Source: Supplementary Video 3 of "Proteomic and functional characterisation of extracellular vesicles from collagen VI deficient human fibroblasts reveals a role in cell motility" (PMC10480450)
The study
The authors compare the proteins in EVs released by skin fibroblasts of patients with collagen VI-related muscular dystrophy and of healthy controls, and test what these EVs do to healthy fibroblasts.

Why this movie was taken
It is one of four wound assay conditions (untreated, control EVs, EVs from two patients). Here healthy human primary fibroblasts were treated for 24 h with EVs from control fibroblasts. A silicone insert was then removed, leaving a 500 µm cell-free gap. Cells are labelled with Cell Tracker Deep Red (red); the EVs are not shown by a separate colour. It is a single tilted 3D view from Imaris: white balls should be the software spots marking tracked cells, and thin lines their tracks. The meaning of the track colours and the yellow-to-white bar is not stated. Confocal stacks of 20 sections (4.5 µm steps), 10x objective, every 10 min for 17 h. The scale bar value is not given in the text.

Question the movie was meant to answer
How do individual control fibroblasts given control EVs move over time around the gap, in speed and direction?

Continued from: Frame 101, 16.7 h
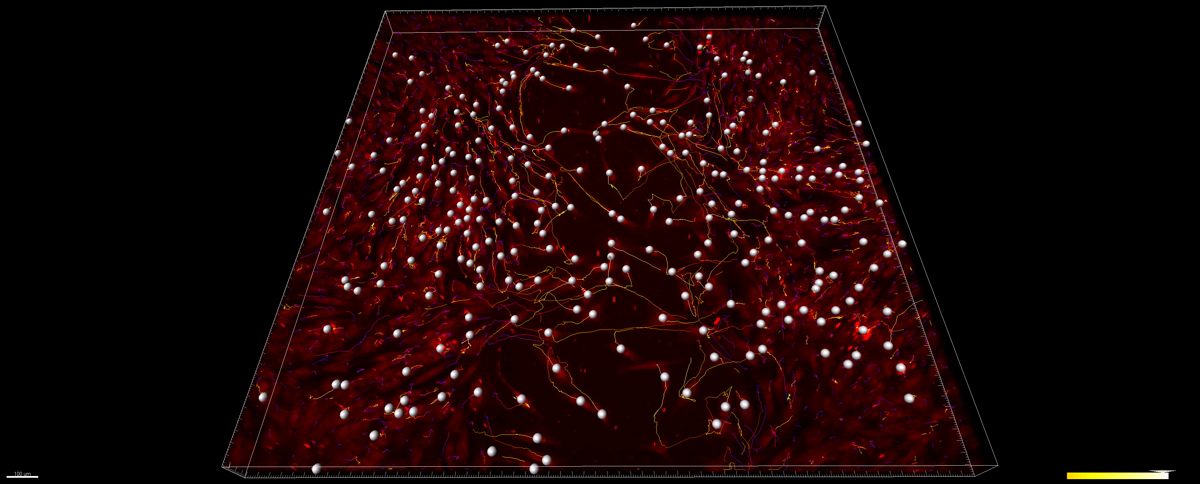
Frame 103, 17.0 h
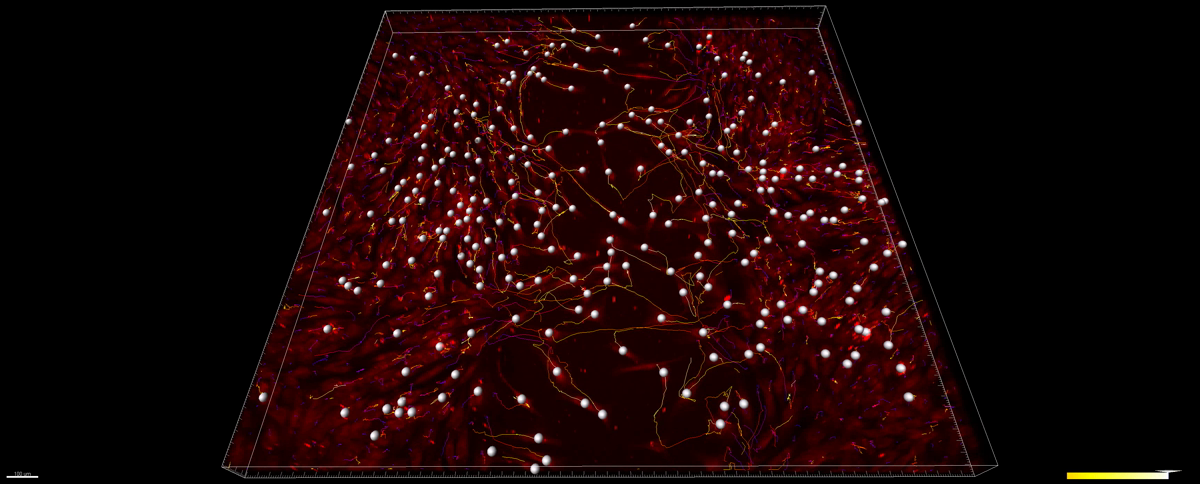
The fibroblasts end the recording still crawling into an incompletely closed gap, with speeds that still differ from cell to cell. In the near-end file from the compact margin, the second cell moves another 10 µm or so while its leader barely shifts, so cells are bunching behind a stalled front. At mid-gap, a looser-margin cell keeps moving inward by about 10 µm, and the compact-margin cell that had turned creeps on along the gap behind its neighbour. That persistence suggests its protrusive front has stably re-polarised, as expected after contact inhibition of locomotion.

A compact, bright body at the looser border shifts roughly 50 µm in 20 minutes, outpacing these crawlers, none of which covers more than about 20 µm. It is probably a weakly attached, rounded cell or debris drifting, rather than adhesion-driven migration.

Overall, entry here was staggered, intermittent and individually steered; any control-EV effect needs the other conditions.

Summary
Removing the insert freed one side of each fibroblast sheet, and border cells then entered the gap individually rather than as an advancing front. Each cell probably had to turn its Rac-driven protrusion toward free space, gain integrin grip, then pull its body forward with actomyosin; only the resulting movement is visible. For about the first hour the margins as a whole held still. Single cells left from about 1.5 h, from both margins, and several soon stalled. By 5.8 h the looser margin led, with leaders sustaining roughly 30–45 µm/h, but from 10.2 h more cells lay inside the gap on the compact side. From 8 h some cells followed others in files, each at its own speed. At 12.3 h one leader had neared cells from the far side and opposing cells came close. After that, some cells slipped past or turned along the gap, consistent with contact inhibition of locomotion. The number of cells inside the gap levelled off after about 14.5 h. At 17 h scattered cells and bridges spanned the gap, but bare substrate remained. Deeper cells that stayed detectable mostly jostled within aligned streams.

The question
The movie answers this partly. Individual fibroblasts crossed the border after variable delays and alternated between crawling and pausing. Sustained leaders covered about 30–45 µm/h, while the typical cell in the gap made a net 10–17 µm/h over two hours; a published dermal fibroblast gap assay reports 27 µm/h on average (PMC7529912). Among cells that moved more than 35 µm in two hours, about nine in ten gained ground inward, but only about half moved more across the gap than along it, already from 5.8–8.0 h. At least one advanced cell turned back (8.5–10.2 h). Speeds come from a tilted view corrected with the movie's own ruler. Fading Cell Tracker lost more than half of the spots, so deeper cells are undersampled, and some spot identities are uncertain. The undefined track colours give no speed. In the untreated movie, counted the same way, a similar number of cells (roughly 60–70) lies more than 50 µm inside the gap at the end. With one field each, a control-EV effect is neither shown nor excluded.

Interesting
First, leaders stalled or even reversed in open space (2.3–5.8, 8.5–10.2 and 12.0–14.5 h), so contact is not the only brake. Rear adhesions or lapsing polarity could explain this. I am fairly sure of the pauses, but not of the cause. Imaging paxillin and a Rac reporter, with mild ROCK inhibition, would test it.

Second, cells followed shared paths (8.0–12.3 h). Followers could use deposited matrix or direct contact. I am moderately sure of the following, because separating spots favour two cells; the mechanism is a guess. Fibronectin and collagen VI staining of the paths, and laser removal of leaders, would separate the options.

Third, the lead changed sides. Beyond 50 µm into the gap there were about 16 looser-side against 10 compact-side cells at 5.8 h, but 23 against 29 at 10.2 h and 28 against 40 at 14.5 h. Fewer neighbours might ease early release, while a denser edge supplies more followers later. Confidence is low, with one gap and cells assigned by which half they lie in. Seeding the two sides at different densities in replicate, or blocking N-cadherin, would test it.

